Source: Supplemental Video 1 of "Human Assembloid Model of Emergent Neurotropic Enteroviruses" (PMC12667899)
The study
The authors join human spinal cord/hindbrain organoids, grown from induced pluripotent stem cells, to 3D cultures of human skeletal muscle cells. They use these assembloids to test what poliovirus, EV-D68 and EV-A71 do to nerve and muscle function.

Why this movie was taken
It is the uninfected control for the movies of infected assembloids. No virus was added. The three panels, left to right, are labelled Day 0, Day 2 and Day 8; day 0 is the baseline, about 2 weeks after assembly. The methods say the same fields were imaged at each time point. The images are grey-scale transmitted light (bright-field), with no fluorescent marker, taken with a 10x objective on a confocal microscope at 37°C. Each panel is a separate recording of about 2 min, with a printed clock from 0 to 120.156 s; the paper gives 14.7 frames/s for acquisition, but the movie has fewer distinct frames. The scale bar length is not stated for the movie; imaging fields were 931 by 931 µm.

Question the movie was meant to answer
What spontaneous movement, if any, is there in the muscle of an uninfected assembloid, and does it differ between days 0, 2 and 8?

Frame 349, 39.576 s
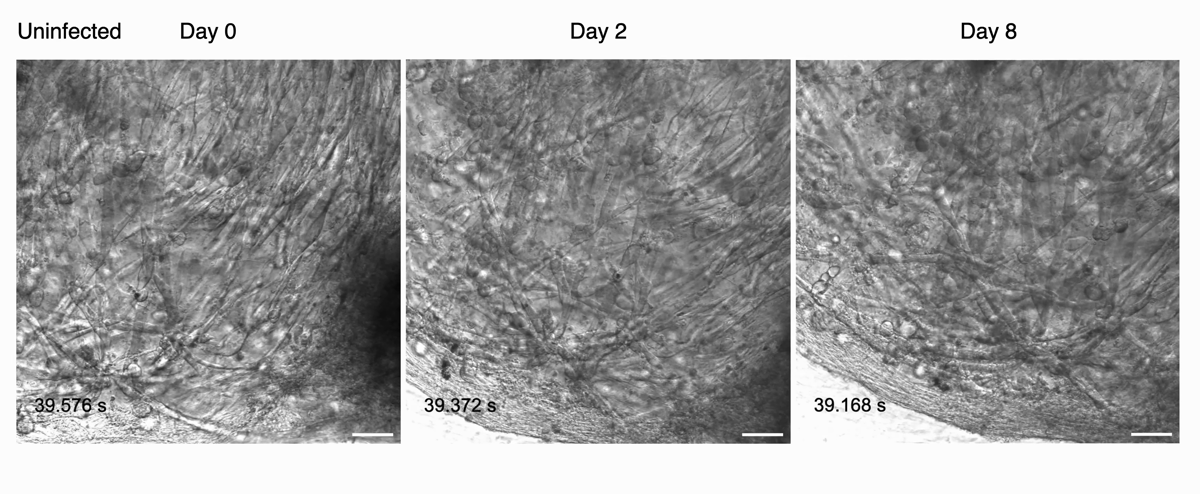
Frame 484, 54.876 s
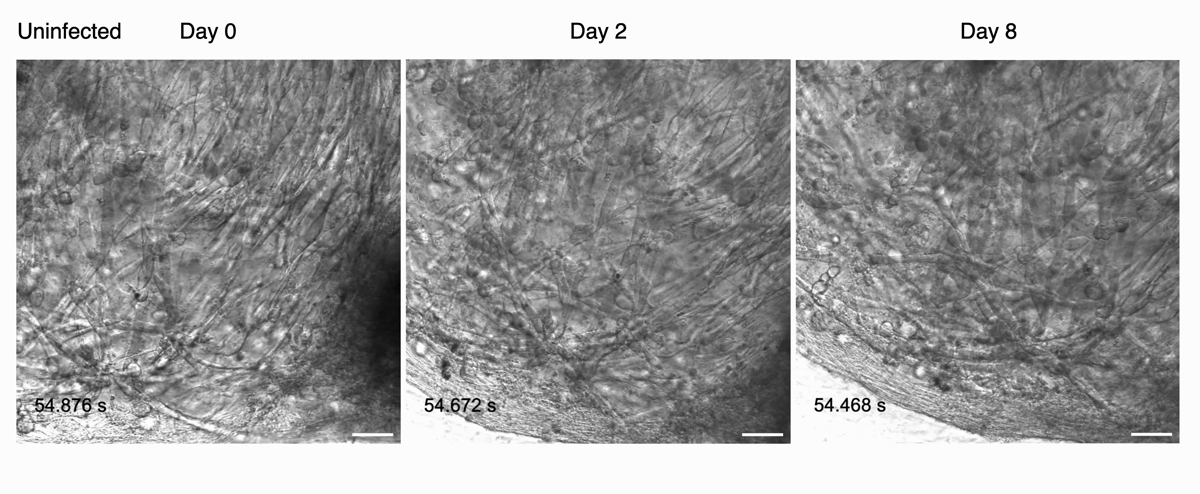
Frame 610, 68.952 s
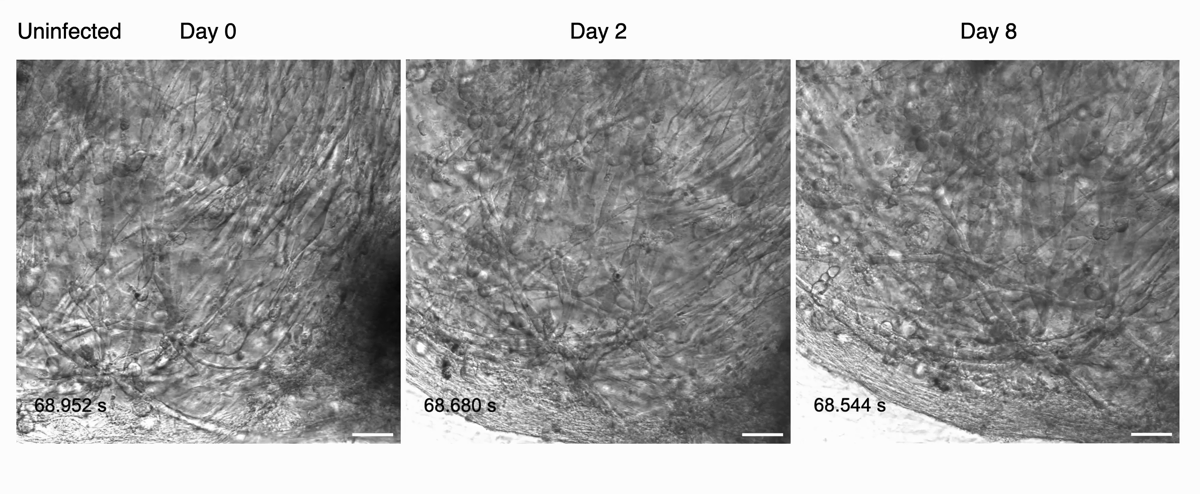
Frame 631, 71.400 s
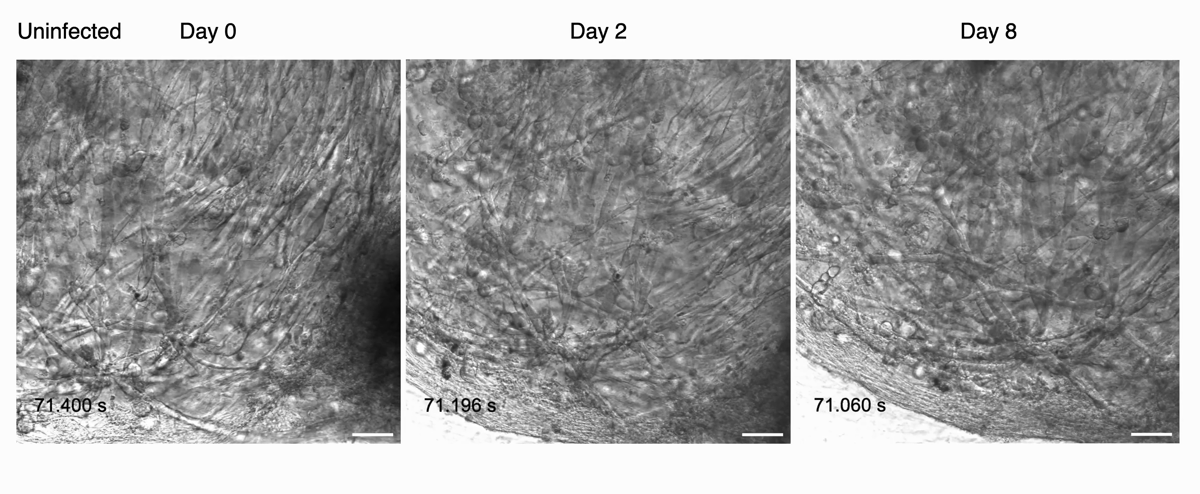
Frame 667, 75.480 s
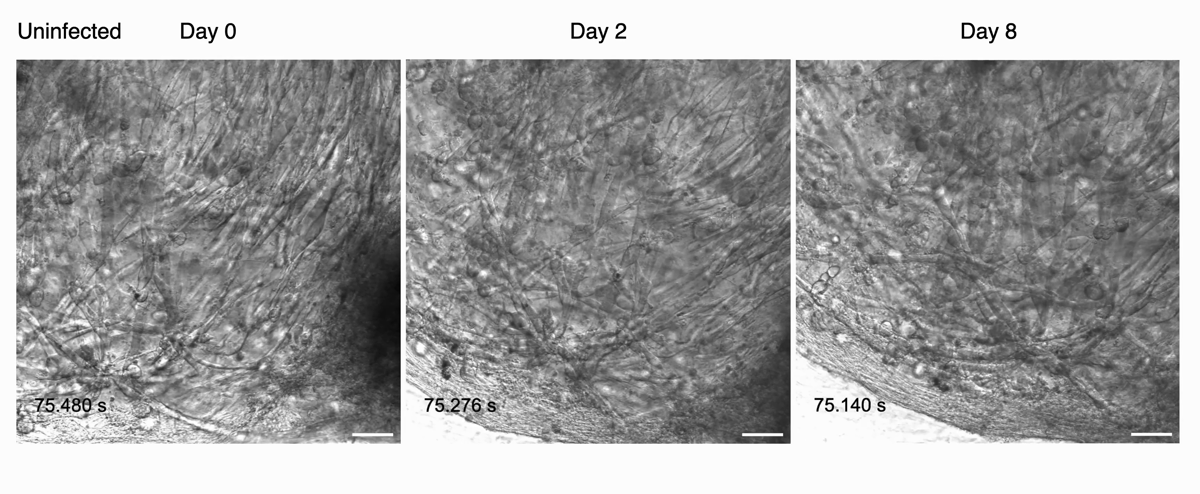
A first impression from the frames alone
Two-state contraction: the strip goes from brief pulls, through flutter, to plateaus lasting seconds. Measured in the notes: early pulls are brief (2-3 s, 5-7 s, 15 s). From about 26 to 31 s the strip flutters around a partly drawn-in position, and later it switches between two positions about 4 µm apart. It is held in at 59.5-63.5, 66.4-73.3, 78.5-81, 84-90, 91-97 and 113-117.5 s, and for most of 98-107.6 s. The drawn-in state therefore fills much more of the second minute than of the first half-minute. Established knowledge: fused or unfused tetanus follows high-rate excitation, and motor neurons can have plateau potentials from persistent inward currents that warm up with repeated activation. Inference: the switching could report bistable motor neuron firing, or prolonged calcium release in the fibre. No other group in the three recordings shows this clear two-state behaviour.

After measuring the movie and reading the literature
Lab-grown human muscle switches into seconds-long holds
In one two-minute recording of lab-grown human muscle joined to spinal cord tissue, one strip went from three brief pulls through a rapid flutter to eight holds in a drawn-in position of about 3 to 7 seconds each; this was seen in one of twelve recordings, and its cause was not tested.

The deciding tests (full-rate twitch timing, calcium, curare) cannot be run on this movie, so what follows shows a movement pattern and not its cause.

In the uninfected Day 0 panel, one strip of muscle beside the star-shaped knot at the lower left changes its way of contracting during two minutes. The step is about 3-4 um and confined to that corner; the upper-left reference stays within about 0.45 um. All seven of the reader's late intervals are found.

Three separate pulls come in the first 16 s. From 26 s the strip flutters, to about 43 s and not 31 s. It then stays partly drawn in, at 40-65% of the later step, until it releases abruptly at 57.5 s. Afterwards it alternates between two sharply separated positions, with eight holds of 2.7-7.2 s (Ashman D 7.7). Time fully drawn in rises from 8% of the first half-minute to about 60% of the second minute. Within that minute holds do not lengthen, which speaks against warm-up.

Ripple is smaller where the mean position is higher, and late holds ripple slightly more than rests. That suits summed twitches, that is, unfused to nearly fused tetanus, which I put at about 60%. Several measurements weaken it: the change near 43-45 s is a jump rather than a smooth fusion, the extra ripple on holds is under 0.1 um, close to tracking jitter, the holds share no spectral peak, and the apparent 2.2 Hz flutter sits at the sampling limit. Stage and encoding faults are made unlikely by the local motion and by where the frozen frames fall.

The neural reading is untested. Curare stops contraction in the nearest human assembloid, PMC12590865, where muscle alone was still, so nerve-driven trains are likeliest. Bistable motor neurons, network bursts, muscle-intrinsic firing or several units adding up would look alike here. The strip correlates weakly, beyond chance, with 3 of 3 other groups in the field, which could be mechanical pull or shared drive.

This is one strip in 1 of 12 panels. By eye, none of the other 11 shows repeated multi-second two-level holds, although a PV Day 0 group alternates flat stretches with fast trains and several panels have 1-3 s pulses.

I found no report of it in the paper: Fig. 1D shows spikes and Figs 1E-J count events. A frame-difference measure hides the holds, and comparison with a fixed frame shows them; that event counts understate sustained contraction is inference. What is left as new is the timing pattern in a single case of a known behaviour.

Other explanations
1. Motor neuron bistability (plateau potentials). For: second-long on-off states are its known form (PMC12644004). Against: no neural data; no lengthening of late holds. 20%.
2. Spinal network bursts driving ordinary motor neurons. For: interneurons are present in hSpO; 3 of 3 other groups correlate with the strip beyond chance. Against: the correlations are weak and negative and may be mechanical pull; other groups do not show the same holds. 40%.
3. Muscle-intrinsic trains or prolonged calcium release. For: rat myotubes alone fire synchronous bursts (PMC5095645). Against: human muscle alone was still in another laboratory. 25%.
4. Several units adding up (levels 0, 0.4-0.65, 1). For: three components preferred after 57.5 s, four overall. Against: late changes mostly go in one step. 30%, compatible with 1-3.
5. Passive snap between two positions. For: two sharp levels; a jump near 43-45 s. Against: a sustained intermediate level. 8%.
6. Stage, focus or encoding artefact. Against: local displacement, steady reference, frozen frames elsewhere. Under 2%.

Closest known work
NEAREST, opened: PMC12590865, human spinal cord organoid plus primary muscle assembloid; spontaneous contractions and calcium waves, stopped by curare, none in muscle alone. Same kind of preparation. Left as new: the timing pattern in one strip (brief pulls, flutter, partial hold, eight 3-7 s holds), not described in the passages I read.
PMC8175425 (opened): human motor neurons with engineered muscle; spontaneous twitches abolished by d-tubocurarine; tetanus there is electrically evoked.
PMC10730704 (opened): self-organised neuromuscular model, contraction raised by ACh and blocked by curare; no hold lengths in passages read.
PMC12644004 (opened): bistable spinal motoneurons, mouse slice and model; firing, not muscle movement.
PMC5095645 (opened): rat myotubes without nerve fire spontaneous bursts.
PMC5021327 (search abstract only): unfused tetanus of rat motor units as summed twitches, imposed stimulation.
Andersen et al. 2020, the method's origin, was not found as an open paper and not read, so it may already show such holds.

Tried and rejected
Strip beside the right-hand dark mass as the reader's strip: wrong object. Automatic hold count in all panels: hits from drift and noise, discarded. The flat 20.5-48.5 s stretch of the right strip as a 28 s contraction: low ripple, and the later train departs from it, so more likely rest; direction of contraction not proved. The reader's 'no other group shows two levels': too strong as worded (right strip, top group, PV Day 0). Warm-up within the second minute: no trend. Smooth progressive fusion between 26 and 57.5 s: the windows show a jump near 43-45 s. Independence of other groups: not supported, weak correlations in 3 of 3. Flutter rate: blocked by sampling.

